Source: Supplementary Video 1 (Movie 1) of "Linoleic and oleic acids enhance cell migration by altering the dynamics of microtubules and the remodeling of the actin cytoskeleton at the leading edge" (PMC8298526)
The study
The authors scratch confluent monolayers of the human ovarian cancer line SKOV-3 and test whether unsaturated fatty acids added to serum-free medium affect cell migration, the actin cytoskeleton and microtubules.

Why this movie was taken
It appears to be the control, without added fatty acid, for companion movies of cells given 16 µM linoleic or oleic acid. Its legend names no treatment; the methods give ethanol vehicle as control. The cells stably express LifeAct-GFP, which labels actin filaments, shown here in greyscale in a single panel. Live confocal imaging with a 60x objective began 4-6 h after the scratch according to the legend (2-4 h in the methods), with one image every 3.7 s for a stated 5 min. The file has 50 frames, fewer than that would give, so its exact time span is unsure. No clock, scale bar or wound direction is marked.

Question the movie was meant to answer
How do the cell edge and its actin structures behave over a few minutes in a cell without added fatty acid?

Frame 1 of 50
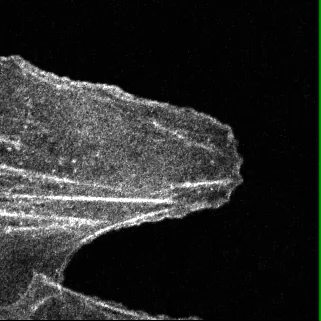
An SKOV-3 cell extends a broad, blunt lobe into cell-free space, probably the scratch, and its LifeAct-GFP reports where actin is filamentous. In migrating cells generally, Arp2/3-branched actin polymerises against the membrane at the front and pushes it outward while the network flows rearward. Adhesions grip the substrate, and myosin II pulls on bundled filaments anchored there. Whether an edge advances, stalls or retracts depends on the balance of these processes, and this control should show that balance over minutes without added fatty acid.

Here the cell already carries both kinds of actin. A thin, slightly scalloped F-actin rim lines the free edge and the lobe tip, fitting a narrow lamellipodium or small ruffles rather than a wide protruding sheet. Straight stress fibres run along the lobe's long axis, mostly on one side; one reaches a small point at the tip, where it probably ends in an adhesion. On that side, a bundle follows the inward-curving edge toward the neighbouring cell, as expected of a contractile cable under tension between anchored points. The diffuse interior signal probably combines fine cortical filaments with unbound or monomer-bound probe. The cell is thus polarised in shape, but one frame cannot show whether its tip is advancing.

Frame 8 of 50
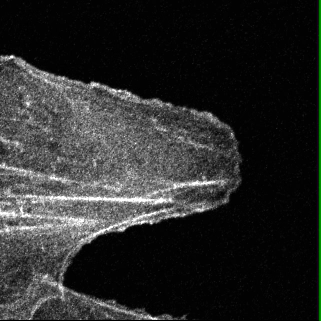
Over this interval, about 26 s at the stated frame rate, the cell remodels its edge without net advance of the tip. The small point at the tip flattens and the foremost margin draws in slightly while the adjoining shoulder fills out a little. Farther back on the convex flank, a bright ruffle shrinks and the edge there starts to give ground. Local polymerisation is probably being offset by retraction and rearward flow, though flow itself cannot be traced here.

Inside the lobe, the tip fibre carries a faint rearward extension that converges on the central stress fibre. It brightens slightly in the first few frames and is near its starting strength by the end, so it is better read as a fluctuating strand than as a newly built one. Such a link could let myosin II tension pass between the tip and cell body. The long stress fibres barely move, consistent with stable anchorage, whereas the rear part of the thin oblique fibre on the opposite side becomes fainter and patchier, perhaps through partial disassembly or a focus change. The concave edge cable nearly holds its curve, so its tension appears close to balanced by its anchors, although the thin edge next to the neighbour creeps slightly into the gap.

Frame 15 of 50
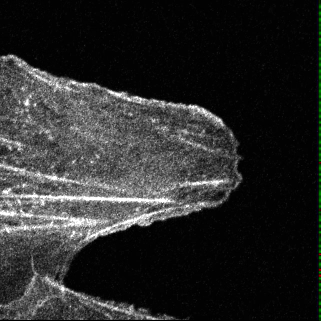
The cell pushes out its convex shoulder, the largest outward step of the lobe edge so far, while the tip stays in place. The shoulder advances by about 5% of the lobe's width as its scalloped F-actin rim becomes a brighter, more continuous band, which fits a local burst of polymerisation against the membrane. Farther back on the same flank, the bright ruffle collapses and the edge draws in by a similar amount, so gain and loss sit side by side on one margin. Beyond the edge cable on the opposite side, another small ruffle grows, so protrusion continues in patches.

The tip regains two small points separated by a shallow notch. One lies ahead of the tip fibre and the other roughly in line with the oblique fibre, suggesting that anchored bundles hold the membrane while the edge between them yields. The oblique fibre persists, so its earlier fading was more likely fluctuation or focus than disassembly. The tip fibre's rearward extension begins to weaken.

At the contact with the neighbour, a thin F-actin spike lengthens while the innermost part of the concave cable dims, perhaps through local junction remodelling, although a focus shift could contribute.

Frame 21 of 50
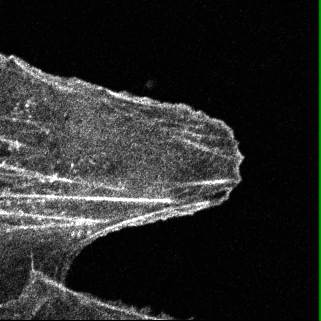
The cell keeps trading gains and losses along its edge, still with little net advance of the lobe. The shoulder's protrusion proves short-lived: its bright F-actin band dims and breaks into scallops, and the edge gives back most of the ground just gained, while the margin nearer the tip fills out slightly. This fits fast-turnover rim actin, probably with brief polymerisation followed by retraction, better than a lasting cortical cable.

At the tip, the notch between the two points largely fills, and the point aligned with the oblique fibre becomes the foremost. That fibre now runs faintly to the edge with finer parallel strands beside it, perhaps because bundles are assembling behind a strengthening adhesion, though focus could contribute. The tip fibre changes the other way at its rear: its extension toward the central stress fibre loses about a third of its contrast, so the bundle shortens from behind while its front brightens.

On the concave side, the small ruffle flattens while the edge cable becomes sharper and traceable closer to the tip. Ruffle actin may be joining the cable, but existing filaments may also be aligning under tension. Next to the neighbour, the thin edge creeps a little farther into the gap. The central stress fibre stays put, so its anchorage seems stable while the rim remodels around it.

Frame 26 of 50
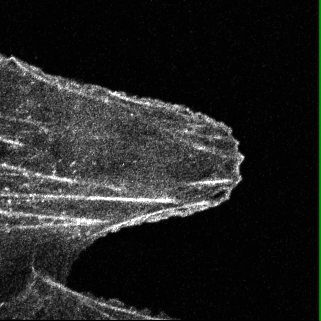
The cell still holds its lobe in place while its finer actin links turn over. The foremost point of the tip does not advance, and the margin beside it becomes more angular, with small points separated by shallow dips. A short new strand appears behind one of these points, next to the oblique fibre, so anchored bundles may be holding the membrane locally while the edge between them yields.

The tip fibre keeps its bright front and goes on losing its rearward extension, now less than half as distinct as when the movie began. The suggested link to the central stress fibre was therefore transient at best. That stress fibre keeps its forward end in place but dims toward the cell body, through actin loss or a slight focus shift, since the diffuse interior dims too.

Along the convex flank, a scalloped F-actin fringe becomes clearer outside the inner band, but the outline draws in along much of its length. This is probably ruffling without advance, with the shoulder completing its retreat. Near the neighbour, the junctional spike holds at first, then shortens and fades, while the innermost edge cable also dims. Disassembly fits both, but their shared location makes focus drift a real alternative.

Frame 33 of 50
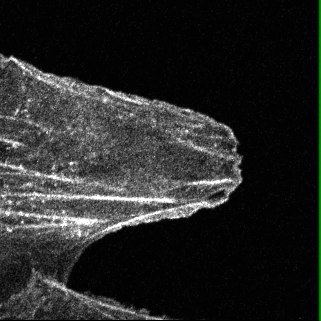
The cell consolidates its anchored bundles while the tip gives a little ground and the thin edge beside the neighbour advances. The oblique fibre gains a more continuous F-actin line running to the edge, and the short strand beside it fades, perhaps because filaments are bundling or aligning under tension. The point ahead of this fibre blunts and draws back slightly, so a stronger bundle is not driving protrusion here. A notch reopens between it and the point at the tip fibre, again suggesting that the membrane yields between attachments.

The tip fibre regains at most a trace of its faint rearward strand, too little to show that the link to the central stress fibre has re-formed. That stress fibre holds position.

Along the convex flank, the ruffled fringe smooths without advancing. On the concave side, actin outside the edge cable fills into a broader, smoother band, so edge activity has probably shifted sides. Closer to the neighbour, the thin edge makes its largest outward step so far, extending what has been a slow creep in one direction rather than a cycle of gain and loss. Small actin spots and curls persist above the stress fibres; their identity is unclear, though vesicle-associated actin is possible.

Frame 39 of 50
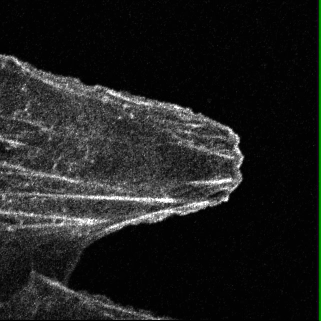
The cell shifts its small protrusive gains back to the tip's convex side, still without advancing the lobe. The corner beside the oblique fibre fills out and becomes squarer, its F-actin rim brightens, and the point at that fibre recovers its slight earlier loss. Short, roughly parallel strands sharpen behind this corner, perhaps because filaments from the rim are being bundled there. The notch beside the tip fibre remains, again fitting a membrane held at anchored points.

On the concave side, the band outside the edge cable narrows and becomes scalloped, so the gain there was temporary. Closer to the neighbour, the thin edge moves farther into the gap and changes from a smooth curve to a more angular bend, probably because the membrane is spreading there or local tension has shifted.

The main stress fibres keep their positions. Their rearward parts and some nearby spots dim along with the diffuse interior, so focus drift or bleaching could explain that loss. A pair of actin spots just inside the convex flank does the opposite and becomes distinct, so a local actin structure is probably forming or coming into focus there. A short spur on one fibre persists, which favours a fibre-attached structure over a freely moving vesicle.

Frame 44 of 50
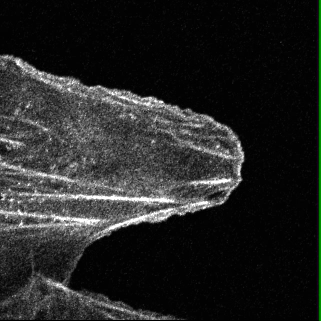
The cell rounds out the convex side of its tip, completing the gain begun in the previous interval, but the foremost margin still hardly advances. The squared corner becomes a smooth arc as the dips between it and the oblique fibre fill in, so the edge is catching up with its anchored points, probably by brief polymerisation along the rim. The shallow notch between the oblique and tip fibres persists, while the small point on the concave side of the tip blunts. The short parallel strands become finer and less distinct, so any bundling there is unstable.

Along the convex flank, a ruffled F-actin fringe widens again outside the inner band and the outline there gains slightly, another turn of the repeated cycle of ruffling and smoothing.

Near the neighbour, the junctional spike becomes traceable again as the innermost edge cable brightens. Renewed assembly is possible, but their paired recovery, like their paired fading earlier, keeps focus drift plausible. The thin edge there gains a little more ground, and did so both while its actin dimmed and while it brightened, so focus alone is unlikely to explain its spread. The main stress fibres stay anchored.

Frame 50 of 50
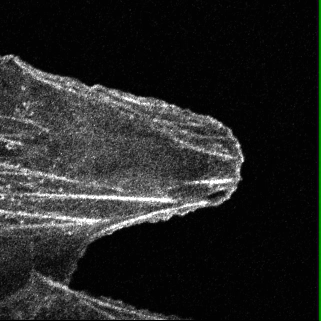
The cell loses part of its latest gain, so its lobe tip ends the movie with little net advance. The smooth convex arc draws in slightly beside the oblique fibre, leaving the fibre's point foremost, while the margin on the tip's concave side fills out a little. The oblique fibre becomes more continuous rearward toward the inner flank band, and a short strand sharpens beside the tip fibre. Bundles are probably being reinforced at anchored points, without pushing the edge forward.

Actin spots farther back brighten together, then dim and rearrange within a few frames while staying near the same site; the pair inside the convex flank also fades, after about a minute of being distinct. Local actin bursts, perhaps at membrane or vesicles, could explain this, though focus contributes uncertainly. The junctional spike flickers but stays traceable until the last frame, where it blurs.

For this one control cell, about three minutes at the stated rate show a rapidly remodelling rim around well-anchored stress fibres. Protrusion and retraction nearly balance at the tip and shoulder, but not everywhere: the thin edge beside the neighbour ends about 7% of the lobe's width farther into the gap, almost without retreat, and part of the convex flank ends behind where it began. The oblique fibre has also shifted sideways by about its own width toward the lobe's midline.

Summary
The SKOV-3 cell keeps its lobe tip in place by combining anchored F-actin bundles with a rapidly remodelled rim, while one thin edge beside the neighbour spreads steadily. Branched polymerisation probably pushes the membrane outward, while retraction, rearward flow and myosin II tension oppose it; the movie shows only the resulting LifeAct pattern and edge shape. Times assume 3.7 s per frame and would stretch if frames were omitted.

By about 52 s, the convex shoulder had advanced by about 5% of the lobe's width with a bright, smooth rim; by 74 s the rim had broken into scallops and most of that gain was lost. Farther back on the flank, a ruffle collapsed over the same first minute and the edge regained only part of the loss. The flank fringe became clearer by 93 s without advancing, smoothed by 118 s, and widened by 159 s. The tip's convex corner filled out between about 122 and 159 s, then drew in slightly by 181 s. The main stress fibres stayed anchored throughout. The tip fibre lost most of its rearward extension between about 35 and 95 s. The oblique fibre, initially short of the edge, became a more continuous bundle reaching it. The tip ended almost where it began, but the thin edge near the neighbour crept into the gap throughout, by about 7% of the lobe's width.

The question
The movie answers the question partly. In this cell, most of the free edge makes small, local protrusions and retractions over roughly three minutes, with almost no net tip advance (frames 1, 26 and 50). Rim actin reorganises within tens of seconds (frames 15, 21 and 26), and gains at the shoulder and the tip's convex side are largely or partly reversed (frames 15 and 21; 39, 44 and 50). The only sustained advance is beside the neighbour (frames 1, 26, 39 and 50). The long stress fibres persist in every frame, while the oblique fibre strengthens without driving the tip forward. In the companion movies, the cells given linoleic or oleic acid turn over roughly two and a half to three times more area per length of edge and bear thin, filopodia-like spikes that this cell's free edge lacks. That comparison is one movie each, assumes equal magnification, and only the treated legends mention a heated, CO2-supplied stage. One cell with no marked wound direction cannot establish typical control behaviour or migration speed, and polymerisation, flow and adhesion were not measured.

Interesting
The edge near the neighbour spreads in one direction while every other part of the lobe fluctuates or retreats (frames 1, 26, 39, 50). Its contact point slides along the neighbour's edge. The spread is fairly certain: it starts before the local actin dims and does not reverse when the signal partly recovers, so focus alone is unlikely to explain it. The mechanism is open. Falling cable tension could let the membrane spread, or the cable could pull the edge forward, as proposed for concave fronts of epithelial sheets [PMC10482382], or the cell-cell contact could be extending. Laser cutting of the cable, with membrane and cadherin markers, would separate these.

The oblique fibre extends to a foremost point while the tip stalls, and it shifts sideways by about its own width, narrowing its gap to the tip fibre by about a seventh. An adhesion may be maturing at its end and resisting retraction rather than promoting advance. In U2OS cells, arcs fuse during centripetal flow, and the resulting tension halts fibre elongation at adhesions [PMC4714978]; something similar is only a guess here. I am fairly sure that the fibre reaches the edge and shifts, less sure how much actin it gained, because both tip fibres and the rim brighten as the interior dims, as a focus shift would also produce. Imaging paxillin with LifeAct in z-stacks, plus traction-force microscopy, would test it.

A narrow F-actin-poor pocket lies between the tip fibre and the concave-side rim. It is faint at first and persists from the early frames to the end, standing out more as the surrounding rim brightens (frames 15, 26 and 50). It could be cytoplasm between bundles, or a membrane fold; its long persistence argues against a forming macropinosome. Its presence is clear, but its identity is very uncertain. A membrane dye with fluorescent dextran in the medium would distinguish these.

